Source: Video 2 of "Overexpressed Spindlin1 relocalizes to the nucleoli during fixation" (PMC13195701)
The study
The authors ask whether fixation methods contribute to the differing subcellular distributions reported for Spindlin1 (SPIN1), a histone reader protein. They image tagged SPIN1 in cultured human MCF7 cells before, during and after chemical fixation.

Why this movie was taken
To watch the tagged protein while fixative is applied. Cells were transiently transfected with SPIN1 fused to mCherry, so expression differs between cells; a companion video shows free mCherry. Formaldehyde solution at 37 °C was pipetted into the well during confocal recording (about 2% final). Three panels show the same field: left, apparently mCherry (grey); middle, apparently Hoechst 33342 DNA stain (grey); right, merge (mCherry red, Hoechst blue). The printed clock runs from -11 s to 300 s, with zero set by the authors as the start of fixation. Scale bar probably 10 µm (stated for the related figure).

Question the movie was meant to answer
Do the brightness and distribution of the tagged protein change while cells are being fixed, and if so when and where?

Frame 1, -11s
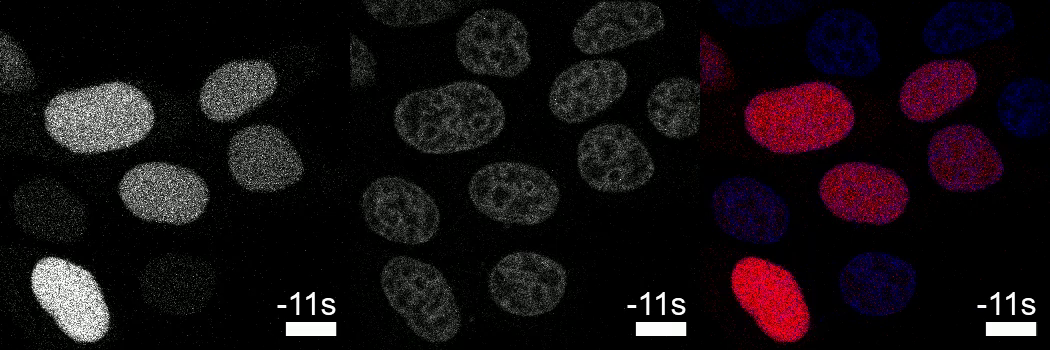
These interphase MCF7 cells hold SPIN1-mCherry almost entirely in their nuclei. SPIN1 is known to read methylated histone H3, especially H3K4me3, through its Tudor-like domains, and other work places it in nucleoli and links it to rRNA gene transcription. Readers of this kind usually bind chromatin briefly, so the pattern in a living cell is probably a moving balance between bound and diffusing molecules. Formaldehyde will challenge that balance: it crosslinks protein amines over seconds to minutes, and molecules not yet captured can redistribute while their binding sites and the mCherry itself are being modified.

At -11 s the cells are still alive and unfixed. Hoechst marks a chromatin network around dark, DNA-poor regions, most of them probably nucleoli, yet SPIN1-mCherry fills the nuclei almost evenly, with neither clear exclusion from nor clear enrichment in those regions. Noise, and near-saturation in the brightest nucleus, could hide modest differences. The cytoplasm is nearly empty, which suggests active import or nuclear retention, since free mCherry would normally spread through both compartments. Transient transfection explains why nuclei range from very bright to undetectable; each cell therefore has to serve as its own baseline.

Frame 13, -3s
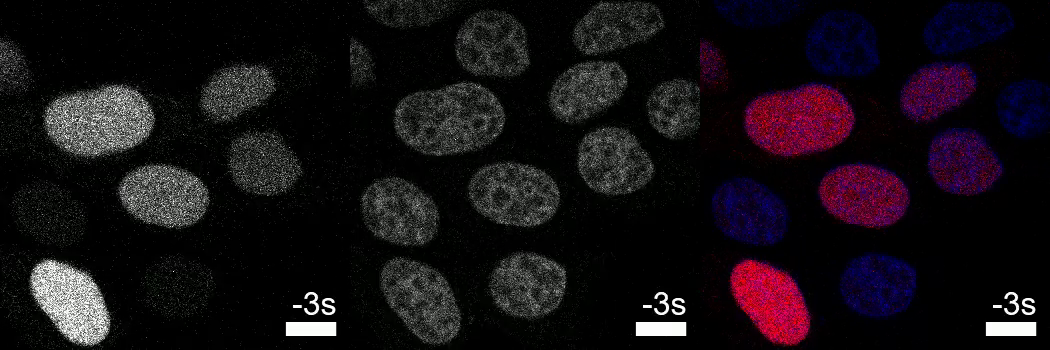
SPIN1-mCherry stays nuclear and nearly even up to -3 s, with no visible escape into the cytoplasm and no new nucleolar pattern, so fixation has not yet visibly shifted the balance between bound and diffusing protein. At -7 s the cells still match the previous frame.

By -3 s, however, the nuclei take up or retain more Hoechst, transfected and untransfected alike. The rise is graded, from about 1.1-fold at the top of the field to 1.6-fold at the bottom, and the same gradient runs within single nuclei. If the laser scans in that direction, dye began to rise while this one image was being recorded, so the added liquid had probably just reached the cells. A change in dye access is likelier than a change in DNA, which cannot rise in seconds.

SPIN1-mCherry dims by about a quarter to a third in the two neighbouring nuclei on the right, slightly in the large nucleus, and hardly at all in the central and brightest ones. The same right-hand nuclei lose their sharp chromatin pattern, so a focus shift probably explains much of that uneven dimming. Loss of SPIN1 is therefore not yet a safe reading.

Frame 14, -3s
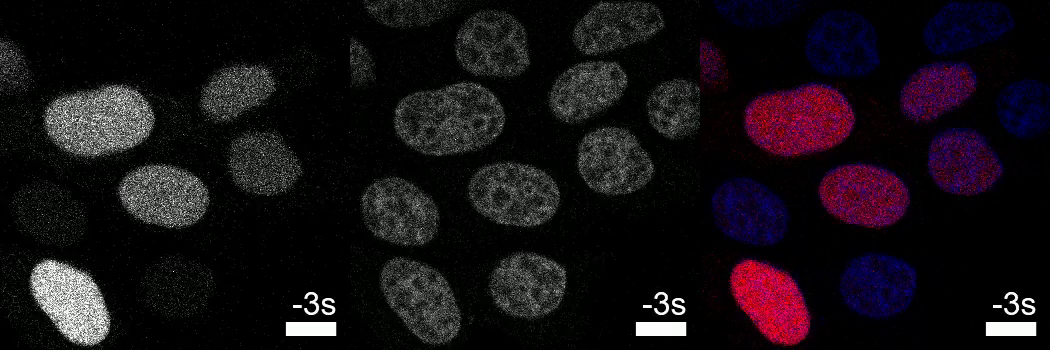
No biological time separates these two views: both carry the -3 s clock, and even the fine speckle within the nuclei matches, so this is the same moment repeated. It therefore cannot show whether the SPIN1-mCherry dimming lasts, and focus shift, an osmotic jolt and early fixative all remain possible.

The repeat does allow a closer look at expression level. Two weakly expressing nuclei, one at the left and one at the bottom, hold a faint SPIN1-mCherry signal that also stays within the nucleus. Several other Hoechst-stained nuclei show almost none, which argues against simple bleed-through of the DNA dye. SPIN1 thus appears mainly nuclear at both low and high expression, while the brightest cells probably add only a trace in the cytoplasm. If fixation later redistributes the protein, these cells could show whether the effect depends on dose, though the weak ones sit close to the noise.

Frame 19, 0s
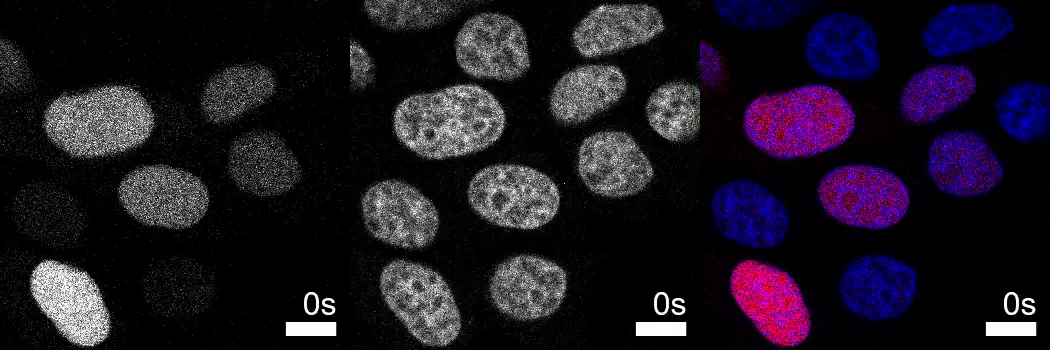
Hoechst floods every nucleus by 0 s, rising another 1.8- to 2.7-fold in expressing and non-expressing cells alike, so the cells are responding in a way that does not depend on SPIN1. Formaldehyde had probably reached them by the authors' zero and may be disturbing membranes or dye efflux, letting more Hoechst reach DNA.

SPIN1-mCherry does not follow with a second step. The large, central, brightest and weakly expressing nuclei hold or slightly regain their -3 s level, and only the two right-hand neighbours lose a further 5% or so. The cytoplasm gains no visible SPIN1. Chemical dimming of the tag has therefore barely begun, if at all, and the two channels are not simply opposite sides of one event.

Chromatin is at its softest in most nuclei now, although some nucleolus-like voids stay put, so the optical section has probably shifted. The voids look richer in SPIN1 in the merge mainly because Hoechst rises around them; mCherry alone is too noisy in this single image to show nucleolar enrichment.

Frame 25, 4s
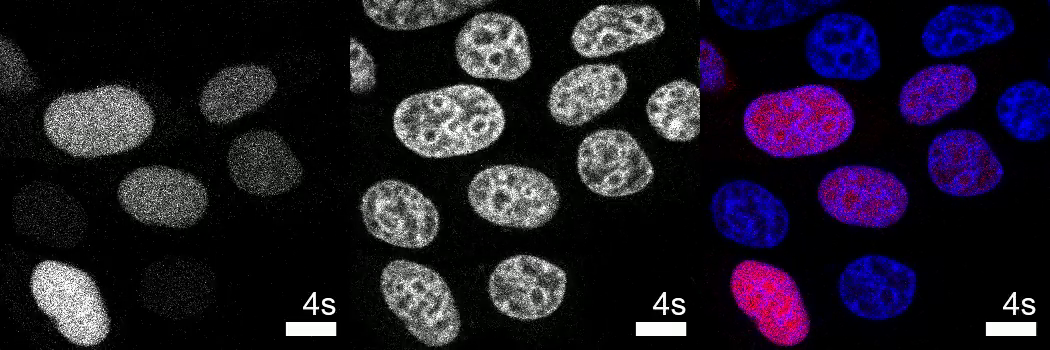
The optical section returns close to where it was before the liquid arrived: in nearly every nucleus, transfected or not, chromatin resolves again into a crisp network with rims around dark voids, probably nucleoli edged by perinucleolar heterochromatin, and the layout resembles that at -11 s. Hoechst itself still climbs, so dye entry continues alongside the refocusing.

SPIN1-mCherry partly recovers where focus had been worst: about 20% in one right-hand nucleus, and 6–7% in its neighbour and the large nucleus. Part of the earlier dimming was therefore focus. The recovery is incomplete in the right-hand pair, while the central nucleus now dims by 9% and the brightest by 4%, so real loss of tag fluorescence is starting.

A first nucleolar difference also appears. Averaged over whole nucleoli, SPIN1 is about 1.2–1.3 times the surrounding nucleoplasm in the central, brightest and right-hand nuclei, against about 1.0–1.1 before. The large nucleus lags at 1.07. By eye the pattern is still nearly even, and formaldehyde may be starting either to shift SPIN1 into nucleoli or to dim the tag faster outside them.

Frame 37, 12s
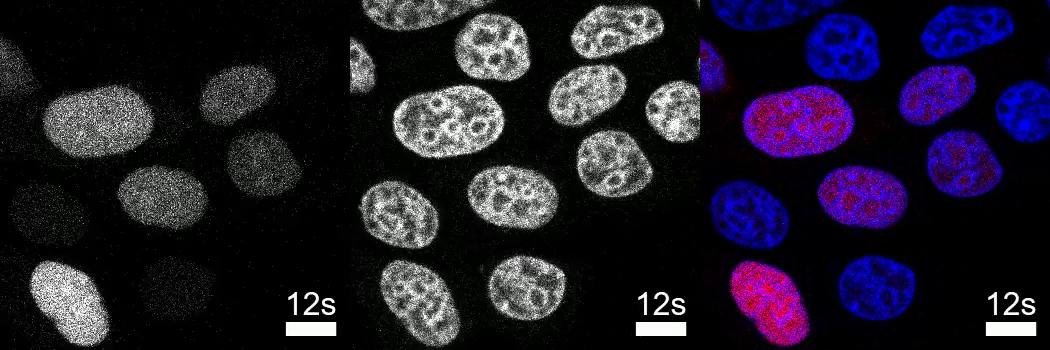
SPIN1-mCherry is now fading in earnest, and it fades unevenly. Between 4 and 12 s the nucleoplasm loses 6–12% of its signal in the clearly expressing nuclei, while their nucleoli lose 2–6%, so nucleolar SPIN1 stands about 1.2–1.4 times above its surroundings. The pattern is shared by the large, central, brightest and two right-hand nuclei, and averaged over each nucleolus it exceeds the noise, although single spots are still hard to see.

Chromatin rims stay sharp and Hoechst gains only a few percent more, so focus shift is a weak explanation for the SPIN1 fade. Bleaching is weak too, because signal barely fell between -11 and -7 s under the same imaging. Modification of mCherry by formaldehyde is more plausible, since other work reports stronger fluorescence quenching at higher formaldehyde concentrations (PMC9817179).

Nucleoli may be retaining or capturing SPIN1 that leaves chromatin, or the tag may simply survive better there. No nucleus visibly gains cytoplasmic SPIN1.

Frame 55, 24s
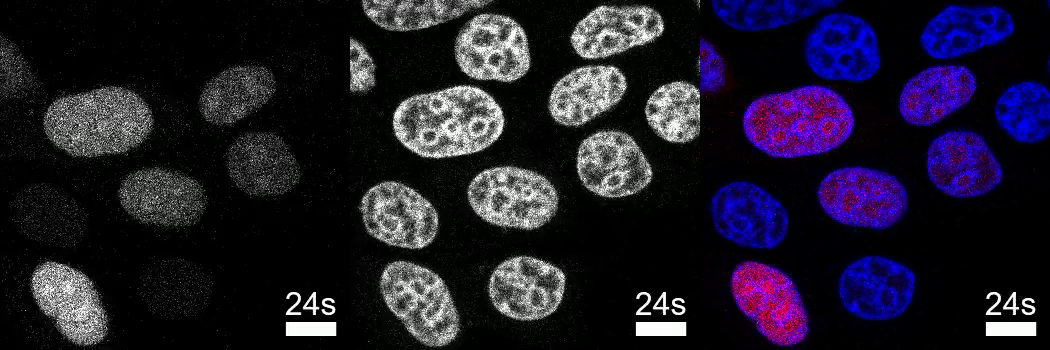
SPIN1-mCherry keeps falling quickly outside nucleoli, and nucleolar contrast now becomes visible. From 12 to 24 s whole-nucleus signal drops by 13% in the large nucleus, 18% in the brightest and 22% in the central one, and by 3–5% in the right-hand pair. Nucleolar SPIN1 rises to about 1.25–1.5 times the nucleoplasm in all five. In the brightest nucleus, central patches stand out from 16 s and keep their place; weaker spots in the others lie in Hoechst-poor voids, probably nucleoli.

Formaldehyde could produce this by weakening SPIN1's hold on chromatin, so that still-mobile molecules collect in nucleoli. Sox2, another brief chromatin binder, is known to leave mitotic chromosomes in seconds to a minute when formaldehyde is added (PMC5156526). Alternatively, nucleoplasmic tag may simply lose fluorescence faster. Falling out of saturation may also unmask contrast in the brightest cell, but unsaturated nuclei show the same change, so that is not the whole story.

SPIN1 does not visibly enter the cytoplasm, and the chromatin network broadly holds its layout, so a large focus shift is unlikely.

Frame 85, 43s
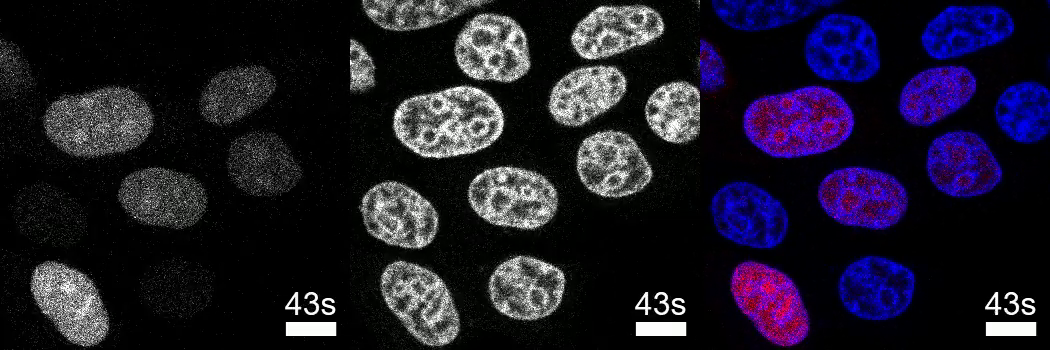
SPIN1-mCherry keeps sorting within the nuclei, and its patches are now clearly nucleolar. The nucleoplasm loses another 4–15% between 24 and 43 s, slower than before but still substantial in the large nucleus, while nucleolar SPIN1 there and in the central and brightest nuclei falls by 4% or less. Nucleolar SPIN1 reaches about 1.4–1.5 times the nucleoplasm in all five clearly expressing nuclei, including the right-hand pair, and its spots lie inside Hoechst-rimmed voids. None visibly enters the cytoplasm.

SPIN1 that formaldehyde has not yet crosslinked may be leaving chromatin and binding in nucleoli. No nucleolus gains brightness in this interval, however, so faster loss of the nucleoplasmic tag remains possible.

The chromatin keeps its layout in transfected and untransfected cells alike, as expected if crosslinking is stabilising it. The central nucleus blurs at 28–32 s but recovers its pattern, so that is probably a brief focus shift.

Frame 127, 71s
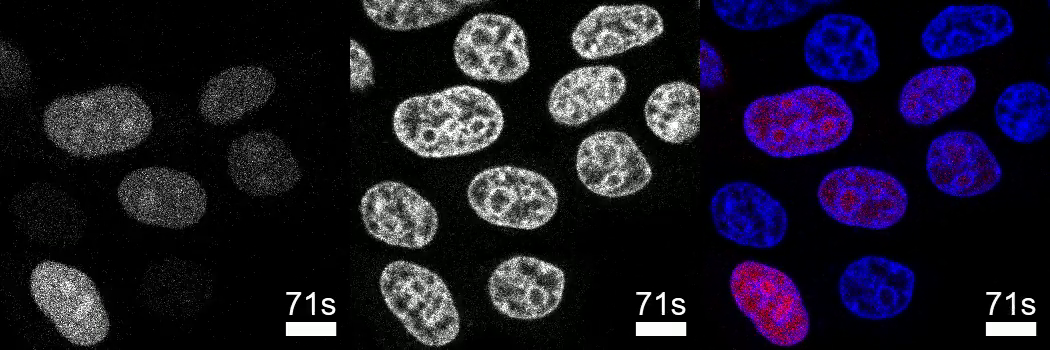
SPIN1's nucleolar contrast has largely stopped growing. Nucleolar SPIN1 stays about 1.35–1.5 times the nucleoplasm from 43 to 71 s in the clearly expressing nuclei, and both compartments now fade together, the nucleoplasm by about 7–11%. A shared fade is what continued modification of the tag would give once little SPIN1 still changes place.

In mCherry alone, the large and central nuclei keep their spots over Hoechst-rimmed voids, probably nucleoli, and the right-hand pair and the brightest nucleus agree when each nucleolus is averaged. This repetition between cells makes noise a poor explanation. SPIN1 does not visibly enter the cytoplasm. Nucleolar capture of SPIN1 during the first 40 s or so, and slower early loss of tag fluorescence there, both remain open.

Chromatin stays close to its earlier layout, with small changes by 71 s in transfected and untransfected nuclei. These probably reflect a slight focus drift, which could alter how clearly individual nucleoli show.

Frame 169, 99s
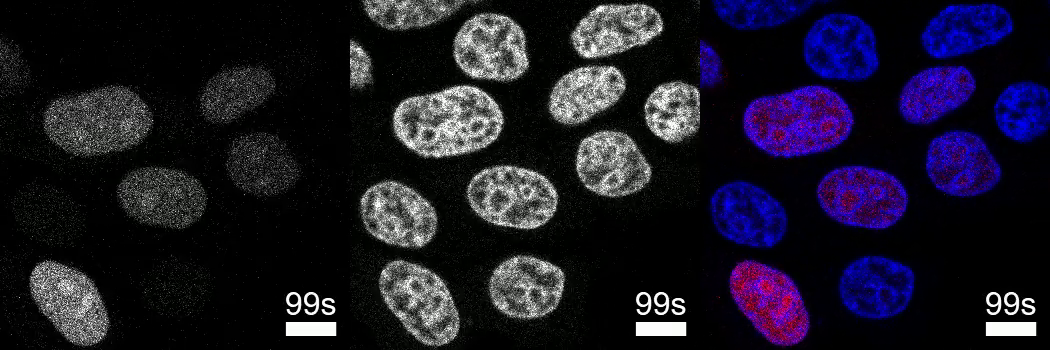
SPIN1-mCherry has nearly reached a plateau: nucleoplasmic signal falls by only 3–9% over these 28 s, and SPIN1 does not visibly enter the cytoplasm. This slowing would fit a formaldehyde reaction with the tag running out of susceptible molecules, and a shrinking mobile pool, though the frames do not measure mobility.

Nucleolar spots persist in the central nucleus, where SPIN1 stays about 1.5 times the nucleoplasm and the chromatin rings remain in place, and in the brightest nucleus at about 1.4 times. They soften in the large nucleus and most in the right-hand pair, where one nucleus falls to about 1.15 times. Chromatin contrast falls with them there: voids blur or fill in, and untransfected nuclei change pattern too.

Nucleoli are unlikely to remodel this way in partly fixed cells, so part of the field has probably tilted or drifted out of focus. The softened spots therefore do not show that SPIN1 is leaving nucleoli; their fading along with the voids supports a nucleolar location.

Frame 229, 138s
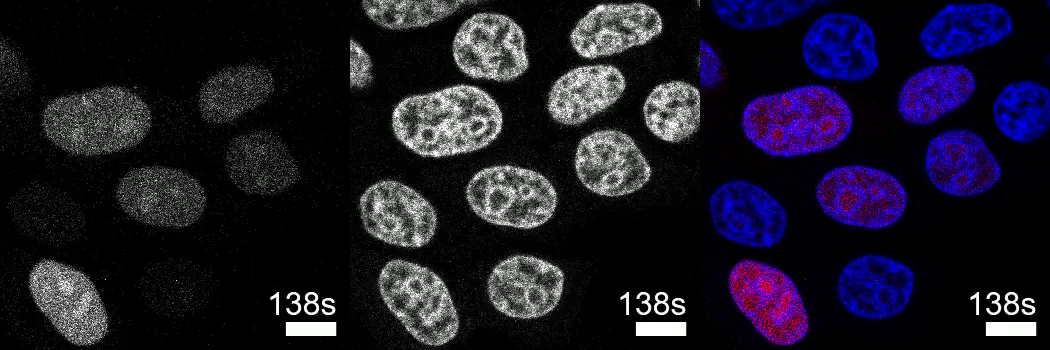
SPIN1-mCherry is now steady: nuclear signal no longer falls over these 39 s, its distribution stops visibly changing, and SPIN1 still does not visibly enter the cytoplasm. Bleaching would continue under the same illumination, so the earlier loss was more likely a chemical effect of the fixative that has run its course. A plateau in fluorescence does not itself prove that SPIN1 is immobile.

Nucleolar contrast recovers in the nuclei that had softened, to about 1.45 times the nucleoplasm in the large nucleus, 1.5 in the central nucleus's right-hand neighbour and 1.3 in the upper right-hand one. Chromatin sharpens with it, so the focal plane has probably returned nearer to the nucleolar centres. This supports the reading that the fading at 99 s was focus drift rather than release. The central and brightest nuclei keep their spots throughout.

The partial regain in nucleolar brightness comes with refocusing and does not show new recruitment, so capture and preferential survival of the tag remain open.

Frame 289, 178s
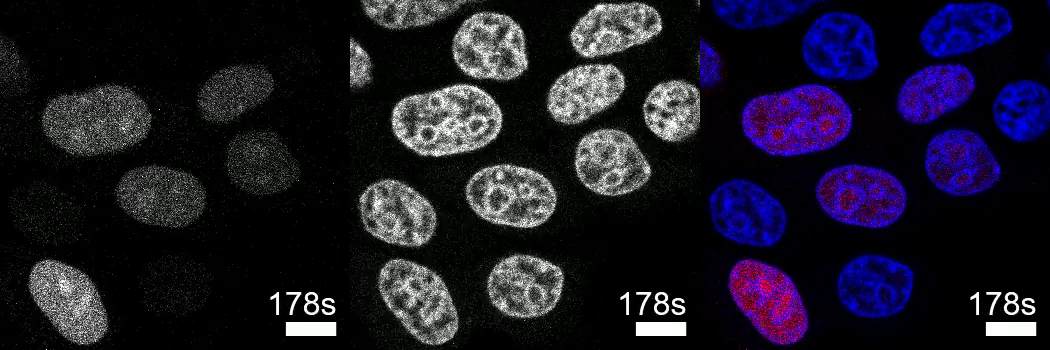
The SPIN1-mCherry pattern now looks essentially fixed in place. Over these 40 s nuclear signal stays within about 3% in the clearly expressing cells, and no SPIN1 visibly enters the cytoplasm. Nucleolar SPIN1 holds at about 1.3–1.5 times the nucleoplasm. The large nucleus keeps SPIN1 spots in the same Hoechst-rimmed voids, probably nucleoli; they look clearer in some images than others, without a trend. The brightest nucleus keeps its patches.

The chromatin also holds its layout: the paired rings in the central nucleus and the single ring in the weak expresser below persist, with only small changes in sharpness that probably reflect focus. This fits a crosslinked nuclear scaffold in which little SPIN1 can still move, though formaldehyde crosslinking can continue without any visible change. The main redistribution therefore belongs to roughly the first minute. A stable end pattern cannot tell whether nucleoli captured SPIN1 or its tag survived better there.

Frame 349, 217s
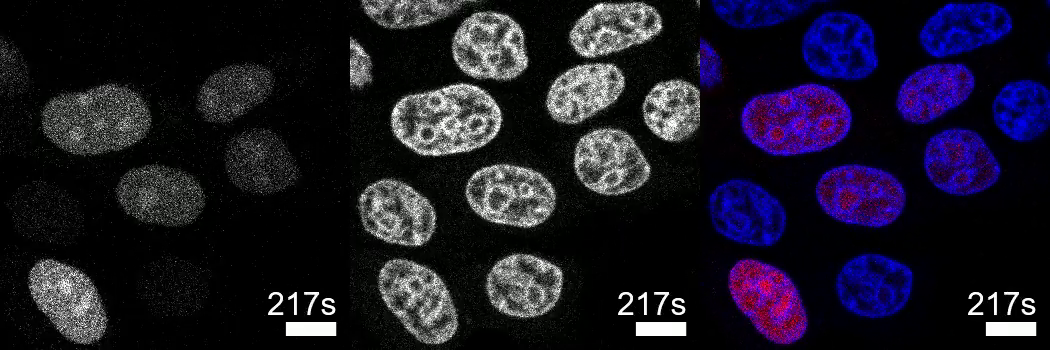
SPIN1-mCherry keeps the pattern it had settled into, as expected if formaldehyde has crosslinked most of it. Nuclear signal is unchanged in the central and brightest nuclei and rises by 3–12% in the large and right-hand ones, where the chromatin also sharpens slightly; a small tilt of the focal plane explains this better than new SPIN1. SPIN1 does not visibly enter the cytoplasm.

The large nucleus still holds SPIN1 spots in the same Hoechst-rimmed voids, probably nucleoli, at about 1.5 times the nucleoplasm, and chromatin rings stay in place.

Nucleolar SPIN1 does not depend on high expression. Averaged over successive images, mCherry alone shows spots inside the rings of the central nucleus and of its dimmer right-hand neighbour, at about 1.5 times the nucleoplasm in both. The two weakest expressers show similar, noisier contrast, about 1.3–1.5 times. A roughly equal ratio over a more than tenfold range of brightness argues against saturation of the detector, or of a few nucleolar binding sites, as the source of the pattern.

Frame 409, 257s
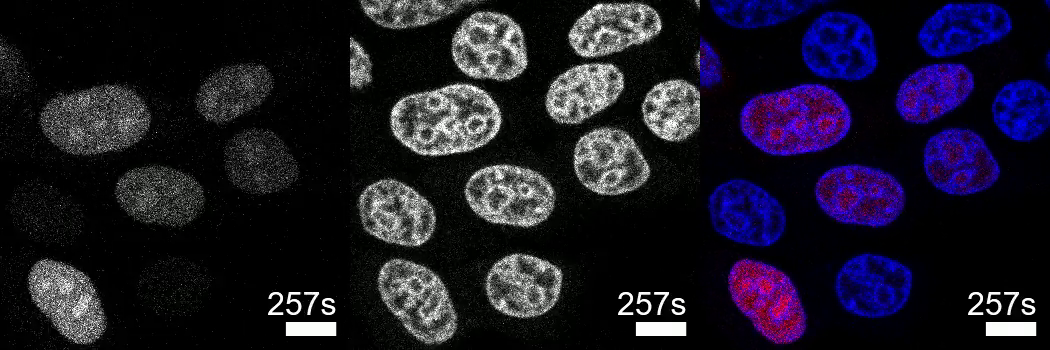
The fixed-looking state persists. Nuclear SPIN1-mCherry stays level in the central and brightest nuclei and gains a few percent in the large and upper right-hand ones, no SPIN1 visibly enters the cytoplasm, and the brightest nucleus keeps its central patches. This is what a largely crosslinked SPIN1 pool would do, and it adds no evidence for further nucleolar capture.

Nucleolar SPIN1 remains about 1.5–1.6 times the nucleoplasm in all five clearly expressing nuclei from 253 to 261 s. The large nucleus keeps its spots in the same probable nucleoli at 257 s, and the rings in the central nucleus stay in place. A ring near the top of the large nucleus becomes somewhat clearer, and an untransfected nucleus changes pattern slightly. Such small differences in crosslinked nuclei fit a slow focus drift better than nucleolar remodelling. The same drift probably accounts for the slight gain in brightness and nucleolar contrast on that side of the field.

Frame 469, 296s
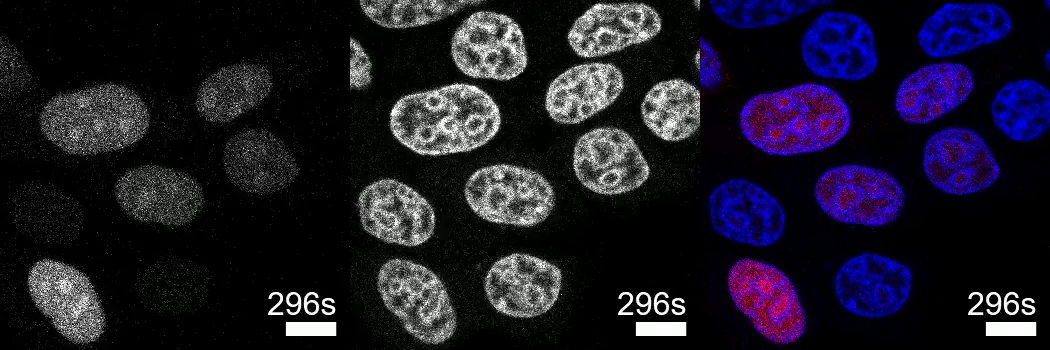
SPIN1-mCherry ends the recording much as it has been since about two minutes: dimmer than in the living cells, still nuclear, and nearly unchanged over these 39 s. Its nucleolar spots persist throughout, at about 1.5 times the nucleoplasm in the large nucleus. Chromatin rings blur a little in the central nucleus while its neighbours stay sharp, which fits a small focus tilt better than remodelling of crosslinked chromatin.

Across the movie, nucleoplasmic SPIN1 loses about 40–50% of its signal, mostly between 4 s and about 90 s in the large, central and brightest nuclei. Nucleoli keep about 80–86% of theirs, and their contrast emerges over the same period, mainly by 40 s.

In the free-mCherry companion, nuclear signal falls by a similar 50–60% on a similar time course, so the dimming belongs largely to the tag. Free mCherry, however, is excluded from nucleoli and remains lower there than in the nucleoplasm to the end, although the exclusion weakens. Nucleolar enrichment above the nucleoplasm is therefore a property of the SPIN1 fusion, and capture of mobile SPIN1 in nucleoli is the better explanation, though not proven.

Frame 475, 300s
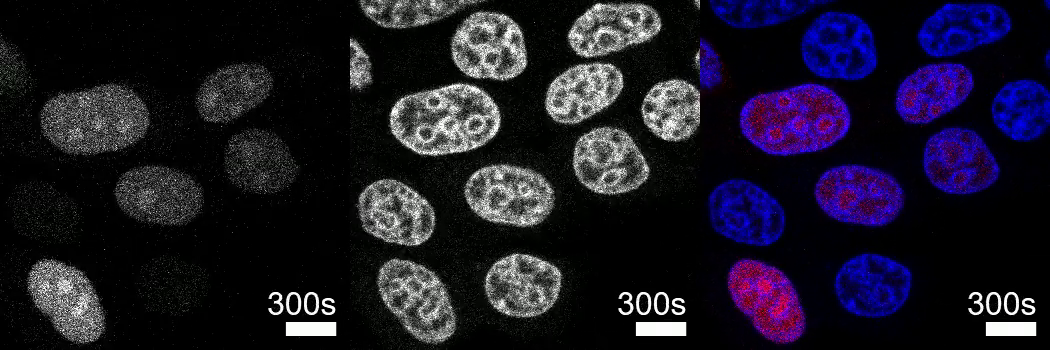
SPIN1-mCherry does not measurably change over these last 4 s: it stays nuclear at the same dim level, and the chromatin keeps its layout, as expected of largely crosslinked nuclei. The large nucleus keeps its spots inside the same Hoechst-rimmed voids, probably nucleoli, at the contrast it had at 296 s. The central nucleus also shows a spot in its left half, and the brightest nucleus keeps its patches.

The closing pattern bears on the authors' question. Seen only now, these nuclei would suggest that SPIN1 is enriched about 1.5-fold in nucleoli, whereas before fixative the same nucleoli held about as much SPIN1 as the nucleoplasm around them. Several of them were already in view then as Hoechst voids, and the moderately bright nuclei were not saturated, so most of the contrast emerged during fixation. Only in the brightest cell could saturation have hidden much of it.

